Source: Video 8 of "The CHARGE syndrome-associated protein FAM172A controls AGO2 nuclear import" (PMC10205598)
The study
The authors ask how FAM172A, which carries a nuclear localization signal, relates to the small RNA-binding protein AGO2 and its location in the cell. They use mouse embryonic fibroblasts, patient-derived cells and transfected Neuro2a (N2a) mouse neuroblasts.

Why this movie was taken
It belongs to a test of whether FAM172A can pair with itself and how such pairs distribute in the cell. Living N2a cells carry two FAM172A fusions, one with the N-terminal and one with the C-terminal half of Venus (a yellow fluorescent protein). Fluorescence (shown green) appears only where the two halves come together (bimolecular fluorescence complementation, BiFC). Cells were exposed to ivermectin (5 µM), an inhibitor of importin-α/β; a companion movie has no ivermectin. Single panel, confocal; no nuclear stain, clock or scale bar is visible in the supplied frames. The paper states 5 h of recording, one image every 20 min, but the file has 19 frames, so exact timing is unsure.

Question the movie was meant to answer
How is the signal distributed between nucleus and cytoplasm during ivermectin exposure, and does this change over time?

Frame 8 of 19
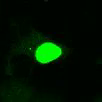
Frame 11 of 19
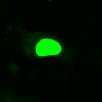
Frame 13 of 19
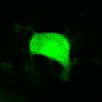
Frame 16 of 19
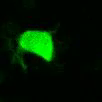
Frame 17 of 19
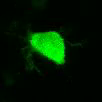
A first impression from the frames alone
Paired FAM172A switches from sharply nuclear to cell-wide within one interval after a long lag in ivermectin. Frames: for 12 frames the saturated signal ends at a smooth, nucleus-like border. In frame 13 an angular body well over twice that area is bright, while the faint neighbour beside it changes little. Knowledge: ivermectin blocks importin-α/β entry, and reassembled Venus is typically irreversible, so moving existing pairs explains the speed better than new pairing. Inference: three routes remain open. (1) The nuclear barrier opened by rupture or drug toxicity. (2) The envelope broke down at a stressed or stalled mitosis, although the cell is angular and never visibly divides. (3) Pairs shuttle quickly and active export emptied the nucleus once import fell below a threshold. Route 3 deserves more weight than the notes gave it, because fast shuttling could redistribute pairs in minutes; the long lag without earlier build-up is then what needs explaining. One cell is followed, so a drug effect is plausible but not shown.

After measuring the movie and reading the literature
Paired protein abruptly spreads from nucleus through cell
In one mouse neuroblast treated with ivermectin, a fluorescent protein pair stays packed in the presumed nucleus for twelve frames and then floods the cell body between two frames; the paper already pictures this cell and plots a delayed drop in 13 cells, but the movie cannot tell blocked import from a leaky nucleus.

FAM172A carries a nuclear import signal, and paired copies glow in the nucleus. The question is why, under ivermectin, one bright neuroblast suddenly lit up throughout its body. The mechanism cannot be tested here: the movie has no nuclear reporter, no envelope marker and no export block. The nearest test, ivermectin plus leptomycin B, shows no such step.

The event is real in 1 of 1 bright cell. Bright area rises from 357 to 892 pixels between frames 12 and 13, and cytoplasm near the nucleus from 35 to 194 grey levels. The largest rise of this kind is only 1.4-fold earlier in the same cell and 1.14-fold in vehicle. Neighbours and background are steady, so a gain change or splice is unlikely. The cytoplasm had been darkening, not brightening, as it also does in vehicle. A brighter core remains afterwards, so the nucleus was not emptied. Because the nucleus was clipped, the amount that left is unknown.

Other cells limit the claim. In vehicle, 0 of 2 cells switch. In ivermectin plus leptomycin B, 0 of 1 does, though with a different, initially cytoplasmic pair. A dim neighbour in the same movie is still compact in frame 19, although without a marker it may not be a nucleus.

The source paper already has the finding. Fig S8B shows this cell before and after. Fig S8C plots 13 ivermectin cells: nuclear enrichment holds to about 3 h, falls by 4 h and is flat to 5 h, with 11 vehicle cells unchanged. The text reports reduced nuclear enrichment. It leaves unsaid how abrupt the change is in this cell, and the claimed likeness to the AGO2 pair is loose, since that curve only flattens.

Import block with continuing export is my narrow first choice, about 42%: it is the drug's target, and blocking export removes the step. The long lag, single jump and nuclear-high plateau fit it less well. Barrier loosening, about 38%, fits those better, but it should also have appeared with leptomycin B. Pore permeability does depend on importin-beta and Ran (PMC4375889), and ruptures look similar but recover (PMC8657813). A reviewer raised an indirect ivermectin effect.

A large inert nuclear reporter beside the pair, unsaturated, in many cells with and without leptomycin B, would decide: a leak frees both, export frees only FAM172A. Overall, this is a true observation that its authors already pictured and plotted.

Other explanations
(a) Drug-linked opening or loosening of the nuclear barrier, including early toxicity, about 38% (lowered from 50% in my first draft). For: lag, jump, then a plateau with the nucleus still somewhat brighter; pairs are probably above the roughly 40 kDa passive limit (pair size inferred; limit in PMC4375889). Against: no step in V3 (1 of 1) or in pooled Fig 3H (n = 20) with ivermectin + leptomycin B; the dim neighbour is still compact in frame 19; no recovery in seven frames, unlike the repaired ruptures in PMC8657813; no barrier marker. 
(b) Mitotic envelope breakdown, about 4%: no rounding, chromosome shadow or division, and the mixed state lasts seven frames. 
(c) Lytic death, about 3%: bright angular body and processes persist to frame 19. 
(d) New pairing in the cytoplasm as main source, about 6%: a sixfold rise in one interval after twelve frames without build-up fits poorly, but summed display signal rises and nuclear loss is unmeasurable because of clipping. 
(e) Focus, gain, splice or another cell, about 4%: neighbours and background match across the step. The remaining few percent is unassigned.

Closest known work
Nearest: PMC10205598 (source, opened): same cell, same delayed drop. Left as new: only the note that this one cell changed within one interval, kept a brighter core, and that barrier loss was not tested. 
PMC11705758 (opened, passages): ivermectin lowers nuclear ERK5, a known kind of effect; other cargo, no abrupt single-cell switch in the passages read. 
PMC4375889 (opened, passages): importin-beta, Ran and Nup153 set passive pore permeability; permeabilised cells, no ivermectin in the passages read. 
PMC8657813 (opened, passages): interphase envelope rupture sends mCherry-NLS to the cytoplasm, then recovers; here no recovery in seven frames. 
PMC11860776 (opened, passages): avermectins block importin-alpha binding and have cytotoxicity; no live redistribution seen there. 
PMC7184752 (search abstract only): the nuclear envelope can leak early in apoptosis.

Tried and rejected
Gain change, splice, another field: unlikely after neighbour and background checks. Gradual import failure before the switch: not seen; the ring falls, but it falls in vehicle too. Complete emptying of the nucleus: rejected, a brighter core remains. Mass balance: abandoned, nucleus clipped. Neighbours as extra switchers: frames 1-9 and 18 show only edge-cut neighbours; the one complete in frame 19 is compact, but its identity and earlier state are unknown. V3 as repeat: N:C drifts from -0.89 to -0.29 with frame-to-frame scatter up to about 0.26 and no sustained step (dimmest-spot nucleus, rough). V3 as decisive export test: rejected, different pair, cytoplasmic start, second drug. Exact clock time: not fixed, 19 frames do not fit 5 h at 20 min. My first preference for barrier loss at 50%: withdrawn, since the nearest test speaks against it.

